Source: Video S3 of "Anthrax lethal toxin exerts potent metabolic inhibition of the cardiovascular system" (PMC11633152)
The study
The authors isolate primary cardiomyocytes from the hearts of 1 to 3 day old newborn mice, culture them, and test what anthrax lethal toxin (protective antigen plus lethal factor) does to their function and metabolism.

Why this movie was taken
It is one of three recordings (Videos S1 to S3) of cardiomyocytes without toxin, the controls for three recordings of cells given toxin for 24 h (Videos S4 to S6). No fluorescent marker is mentioned; the image is greyscale transmitted-light style. It is a single view, a screen recording of a tablet; an on-screen label reads "ECHO Pro", apparently the camera app. The round white button, status icons and the control panel in the last frame belong to the tablet, and the first and last frames are blurred by its interface. Frame interval, magnification and scale are not stated, and no clock or scale bar is visible in the frames supplied. About 368 of the 1144 frames are distinct, so many are repeats.

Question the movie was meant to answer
Do cardiomyocytes without toxin contract in culture, and if so, how often and with what rhythm?

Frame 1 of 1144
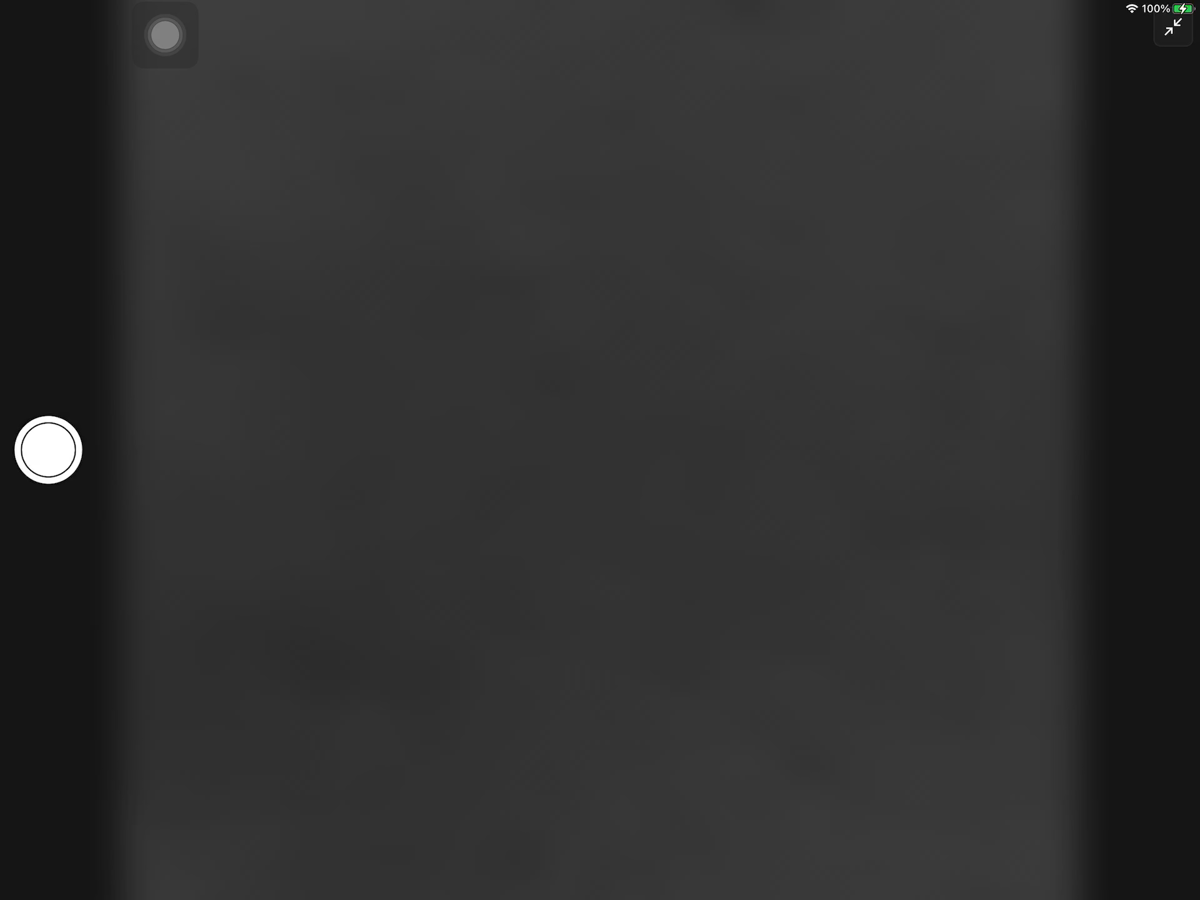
The system is a culture of heart muscle cells from 1 to 3 day old mice, kept without toxin as the control for cells given anthrax lethal toxin. In other work, neonatal cardiomyocytes attach, spread and often beat without a nerve supply: some depolarise spontaneously, calcium enters through L-type channels and triggers further release from the sarcoplasmic reticulum, and myosin pulls on actin until SERCA and the sodium-calcium exchanger clear the calcium again. Gap junctions can pass the action potential between touching cells, so a connected sheet may beat as one while isolated cells keep their own rhythms. Each beat costs ATP, mostly from mitochondria, so beating also depends on metabolism. Lethal toxin could disturb this because protective antigen carries lethal factor into the cytosol, where this protease cleaves MAPK kinases.

The movie asks whether untreated cells contract, how often and how regularly. Beating should appear as brief, repeated shortening of cells that return to the same shape, unlike slow crawling or drift of the whole field. The cells' present state cannot be read, because the tablet's interface blur hides their outlines and contacts; neither their health nor their beating can be judged yet.

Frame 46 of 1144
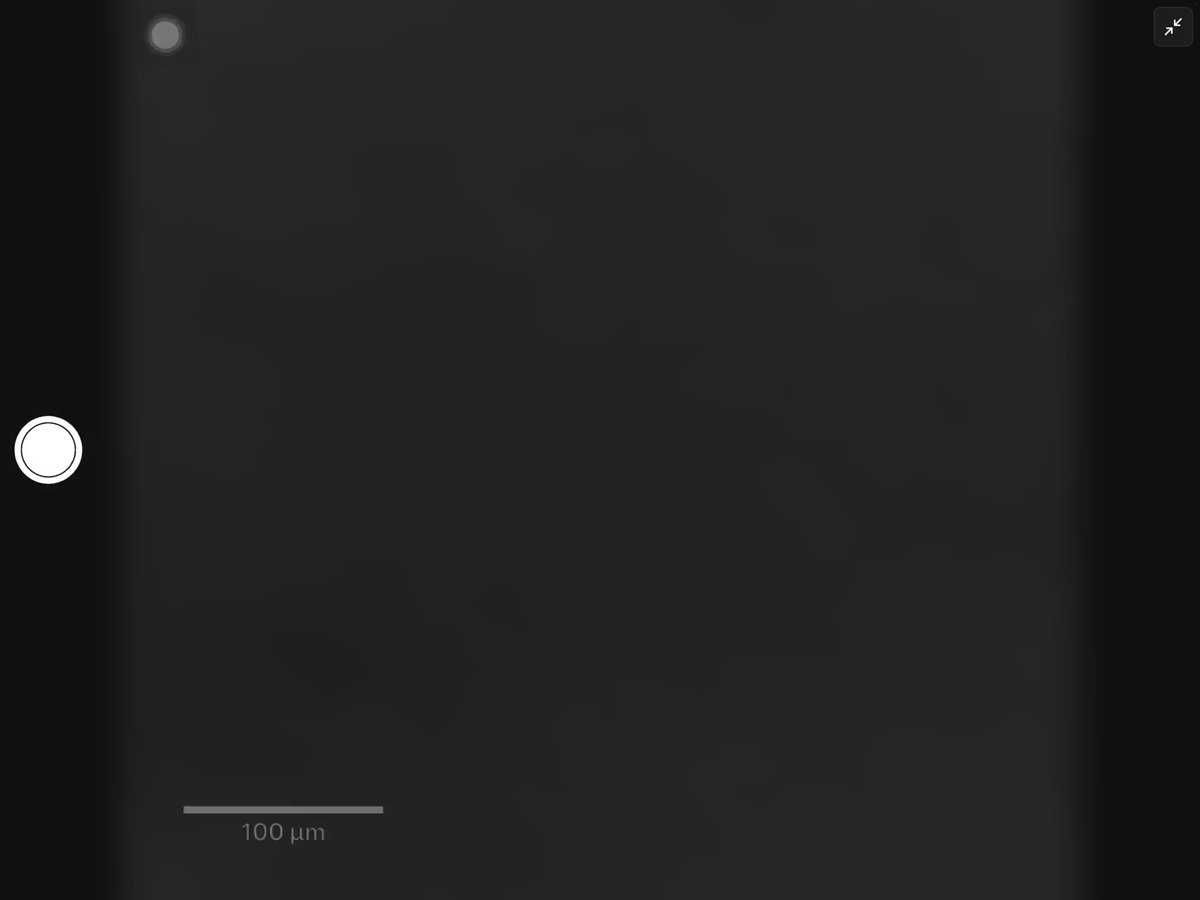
The cardiomyocytes cannot yet be said to be beating or resting. The faint shading from the culture stays indistinct through the interval, and the overall darkening comes from the tablet's interface, not from the cells losing contrast or detaching.

A 100 µm scale bar has now appeared, which the background did not list. If it applies to this view, the field is a little under 500 µm across. In other cultures, spread neonatal cardiomyocytes are typically some tens of micrometres long, so the field could hold dozens of cells, enough to compare whether neighbours beat together through gap junctions or separately.

Scale also explains why silence here means little: sarcomere shortening in an attached cell probably moves its edges only a few micrometres, because adhesion to the dish resists it. The blur would smear out such movement, so the lack of visible twitching is not evidence of quiescence.

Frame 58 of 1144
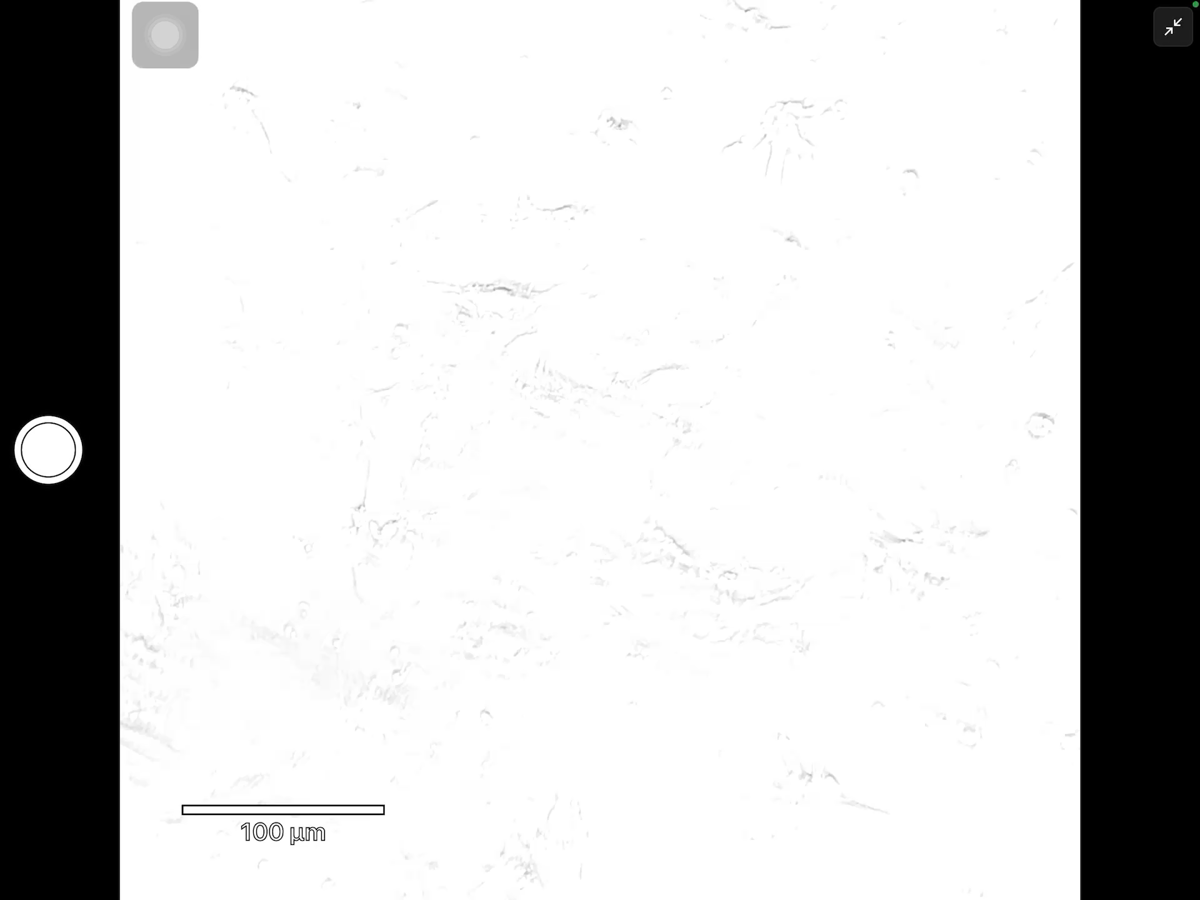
The culture now shows itself as attached, spread cells rather than a field of loose round ones. Long, roughly parallel edges, some about 60 µm long, and a fan of fine radiating lines near the top edge suggest cells pulled flat by adhesion to the dish. In other cultures, such adhesions anchor the myofibrils and let them pull against the substrate, but no striations resolve here. Some of these cells could be fibroblasts, which commonly persist in heart isolates and do not beat. A few small rings, the clearest about 14 µm across, are probably rounded, poorly attached or dying cells, or debris.

The image is overexposed, so only the most refractile edges survive; blank areas need not be cell-free, and contacts that could carry gap junctions cannot be judged. The edges hold their positions over the few frames since they appeared, too short a span to rule out a pause between beats.

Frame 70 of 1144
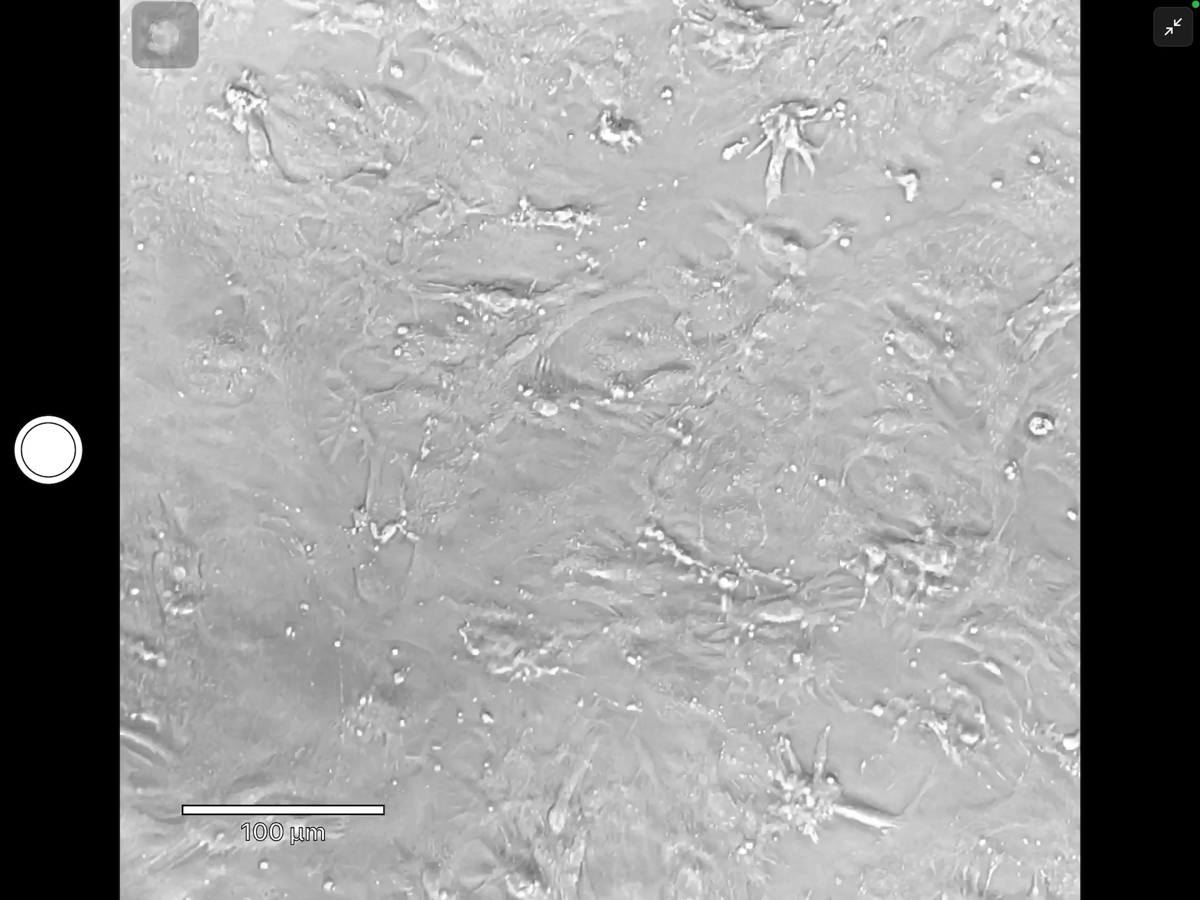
The heart cells form a nearly continuous sheet, so conditions for electrical coupling are better than the sparse edges suggested. With exposure recovered, flat, granular, overlapping cells fill areas that looked blank, and neighbours appear to touch almost everywhere; whether gap junctions join them cannot be seen.

The fan near the top edge, read earlier as a cell pulled flat, is instead a thick, refractile body about 50 µm across with stout arms, and a similar one lies near the bottom edge. In other neonatal cultures, cardiomyocytes often stand thicker than the thin fibroblasts beneath them, so these could be muscle cells, but cells retracting as they die could look alike. Small bright beads scattered over the sheet are probably blebs or debris.

Arms, beads and most cell edges keep their positions while the image darkens. An elongated cell near the lower edge shifts by about 0.7 µm over a few frames, which would suit a muscle cell late in a beat, but the changing exposure makes one small step unsafe to call contraction. The rest of the sheet could be in diastole between beats.

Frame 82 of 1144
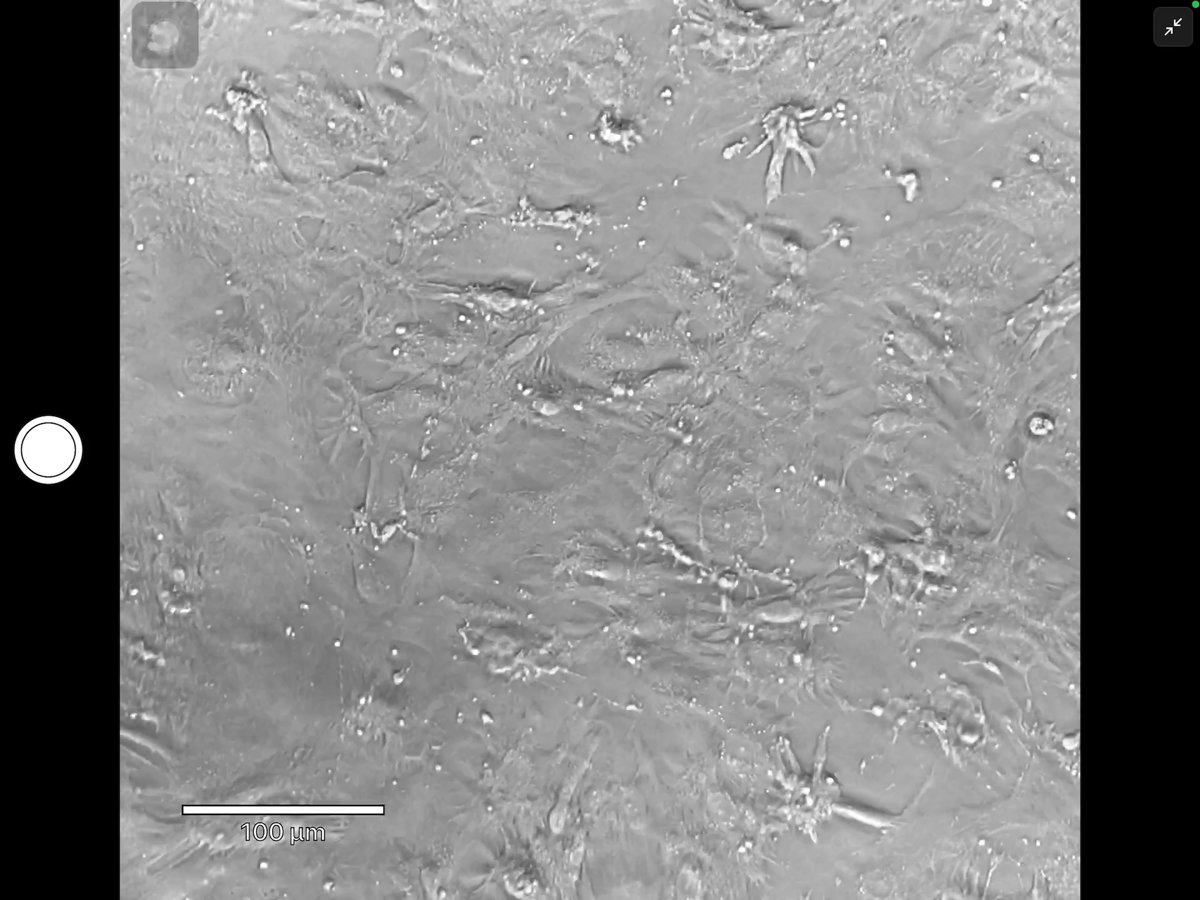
The sheet contracts in the second half of this interval. A broad granular cell with a dark fold, at the upper left of the sheet, rests at first; then, from about frame 75 to 79, a bead riding on the end of its fold is drawn over a micrometre into the cell, the granular interior moves with it, and the new position holds to the current frame. Real displacement of the same bead and granules is what sarcomere shortening would give: calcium has probably risen, and myosin is pulling organelles and surface toward the cell's middle. Softer texture alone could come from compression or exposure, but a carried bead could not.

Beads on neighbouring thin areas stay put, so the field has not drifted. The elongated cell near the lower edge starts to shift a few frames after the folded cell, so the contraction does not reach every cell at the same moment. Relaxation back to the starting position is still needed to call this a full beat.

The two stout-armed bodies move much less, by a few tenths of a micrometre at most, so they give no clear sign of contracting themselves.

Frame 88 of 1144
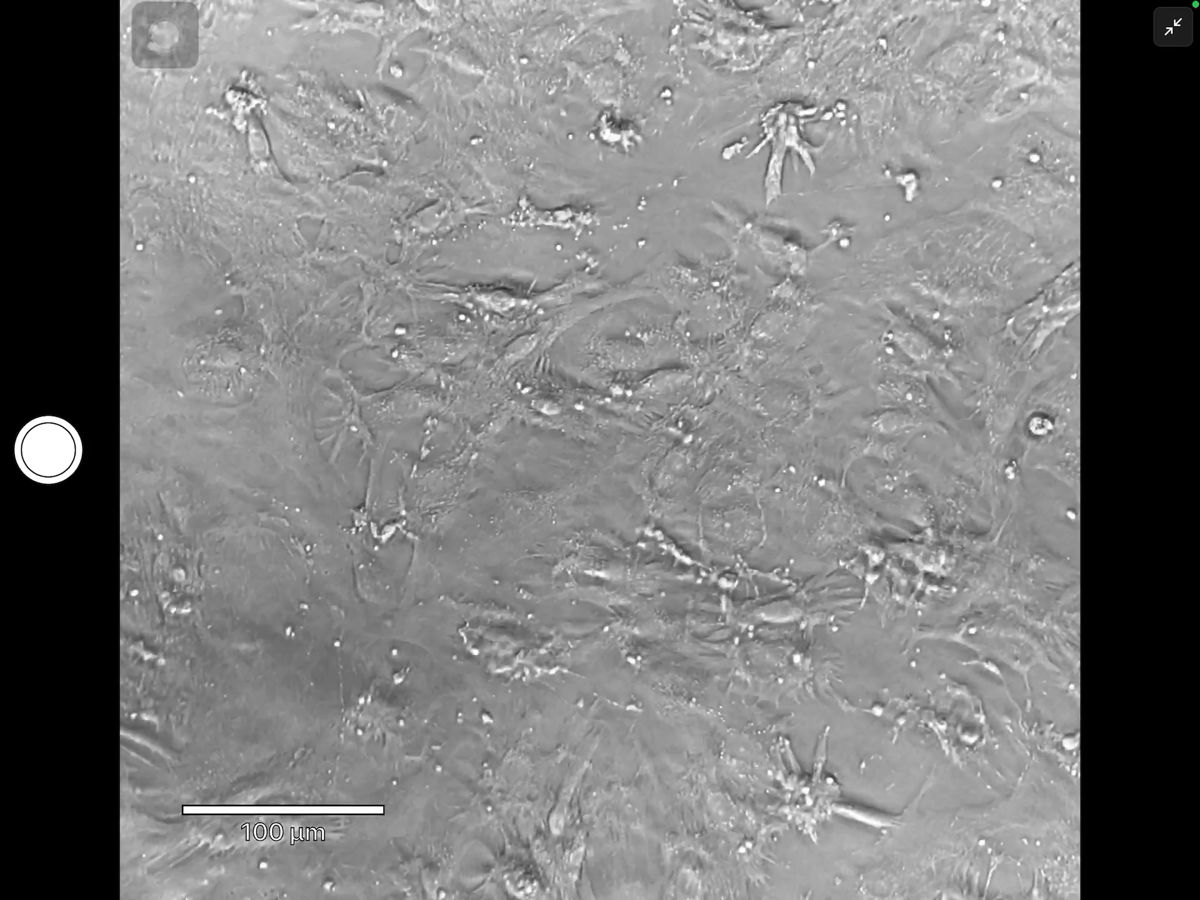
The folded granular cell at the upper left stays shortened throughout this interval, so this is the held phase of a contraction rather than a passage into relaxation. Its bead remains drawn in, at the position reached in the previous interval, to within about a tenth of a micrometre. In living muscle such a plateau would last while cytosolic calcium stays high enough for myosin to keep cycling on actin, before SERCA and the sodium-calcium exchanger clear it.

Other cells are not in exactly the same phase. The elongated cell near the lower edge completes its own shift only now, several frames after the folded cell, and the core of the upper stout-armed body is tugged by about 0.3 to 0.4 µm. This staggered timing would fit excitation spreading from cell to cell with a delay, or a neighbour being pulled passively.

The ridges of the small cell at the left margin and the spokes of the fan-shaped cell look crisper, but their edges hardly move, so that crispness could be compression and does not tell which phase those cells are in.

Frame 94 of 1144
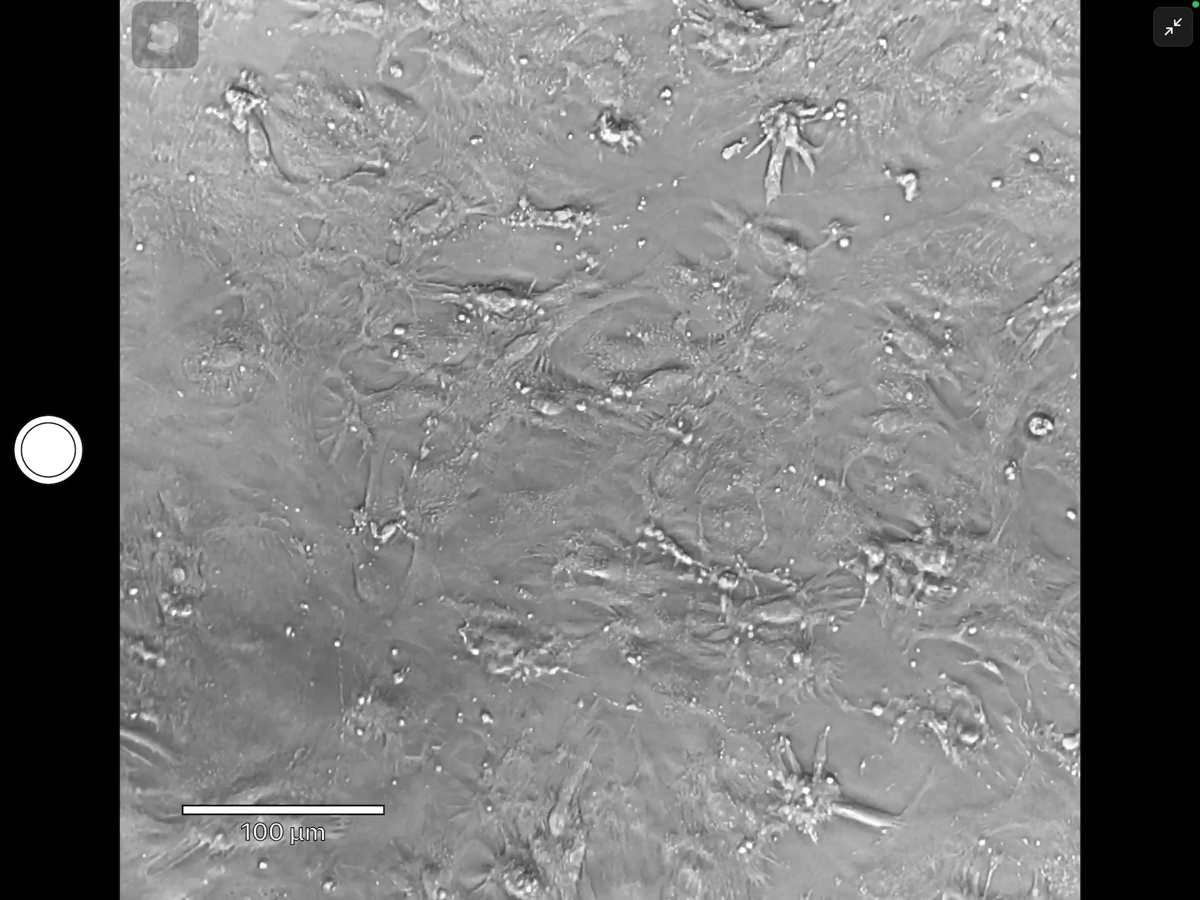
The folded granular cell begins to relax, so the contraction seen earlier is now being reversed. It holds its shortened form to about frame 91; then its bead and granules move back outward together, already part of the way by the end. Calcium is probably being cleared, myosin is letting go of actin, and the adhesions, titin and stretched cytoskeleton are pulling the cell back to length.

The same bead going in and now coming out, while beads on thin areas nearby stay put, answers the doubt about drift and compression for this cell. The small cell at the left margin also moves, by a few tenths of a micrometre, so more than one cell changes within these few frames. The elongated cell near the lower edge has not yet returned and still trails behind.

The fan-shaped cell's spokes lose some clarity with little displacement, so it could be a thin fibroblast tugged by its neighbours or simply show texture change. One cycle gives no rhythm, and the frame interval is unknown.

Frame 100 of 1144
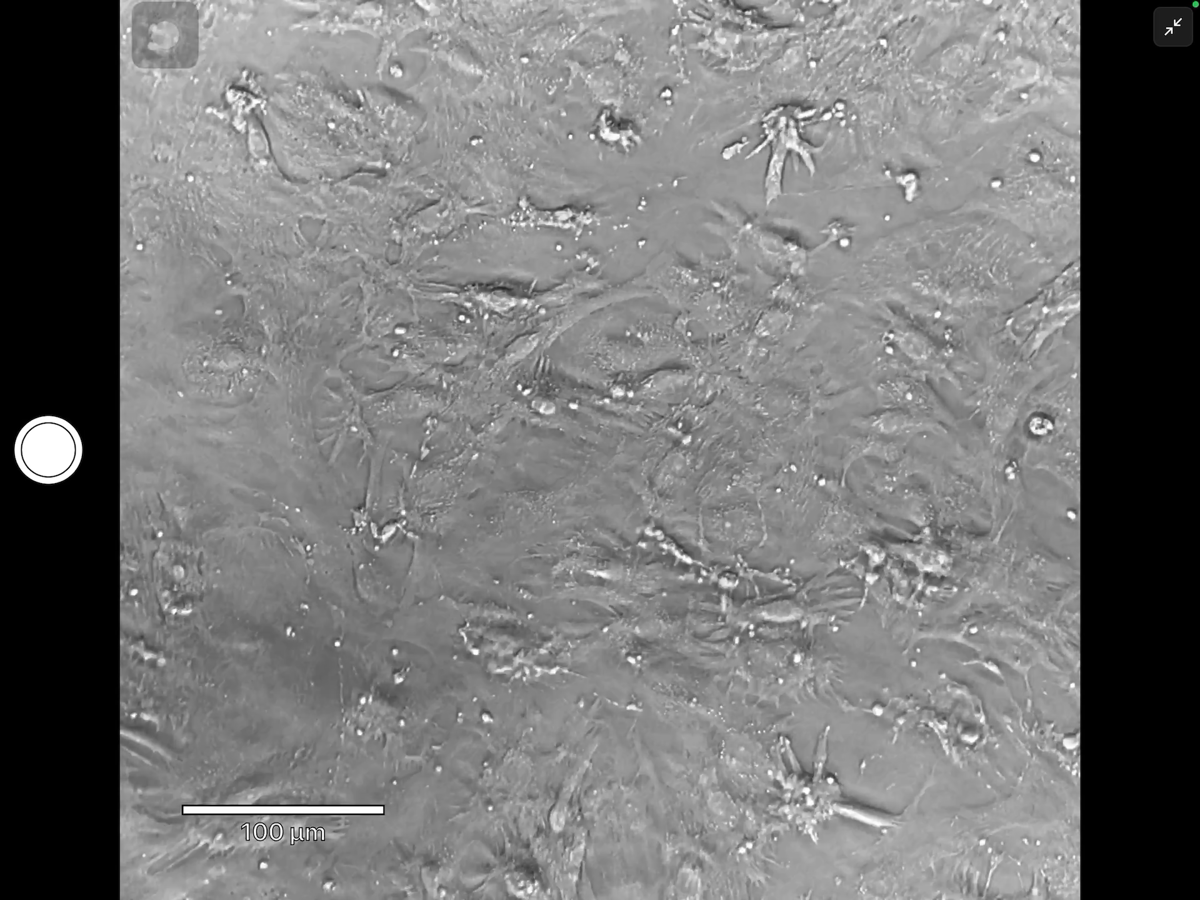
The folded granular cell completes its relaxation, closing one full contraction and relaxation followed in the same structures. Its bead is back at the outward position by about frame 97 and stays there, and the dark fold looks flatter. The elongated cell near the lower edge now swings back too, again a few frames later than the folded cell, so the lag seen during contraction is repeated during relaxation.

A lag kept through both phases would suit cells excited in sequence through gap junctions better than cells moving at random, although a passive pull through the sheet could also arrive late. Calcium is presumably low again in these cells, and the work of lowering it, by SERCA and the sodium-calcium exchanger's ion gradients, costs ATP as contraction did.

The flat fan-shaped cell moves by only a fraction of a micrometre and may be a fibroblast carried by its neighbours. One beat shows that untreated cells contract and recover; it does not yet show how regularly.

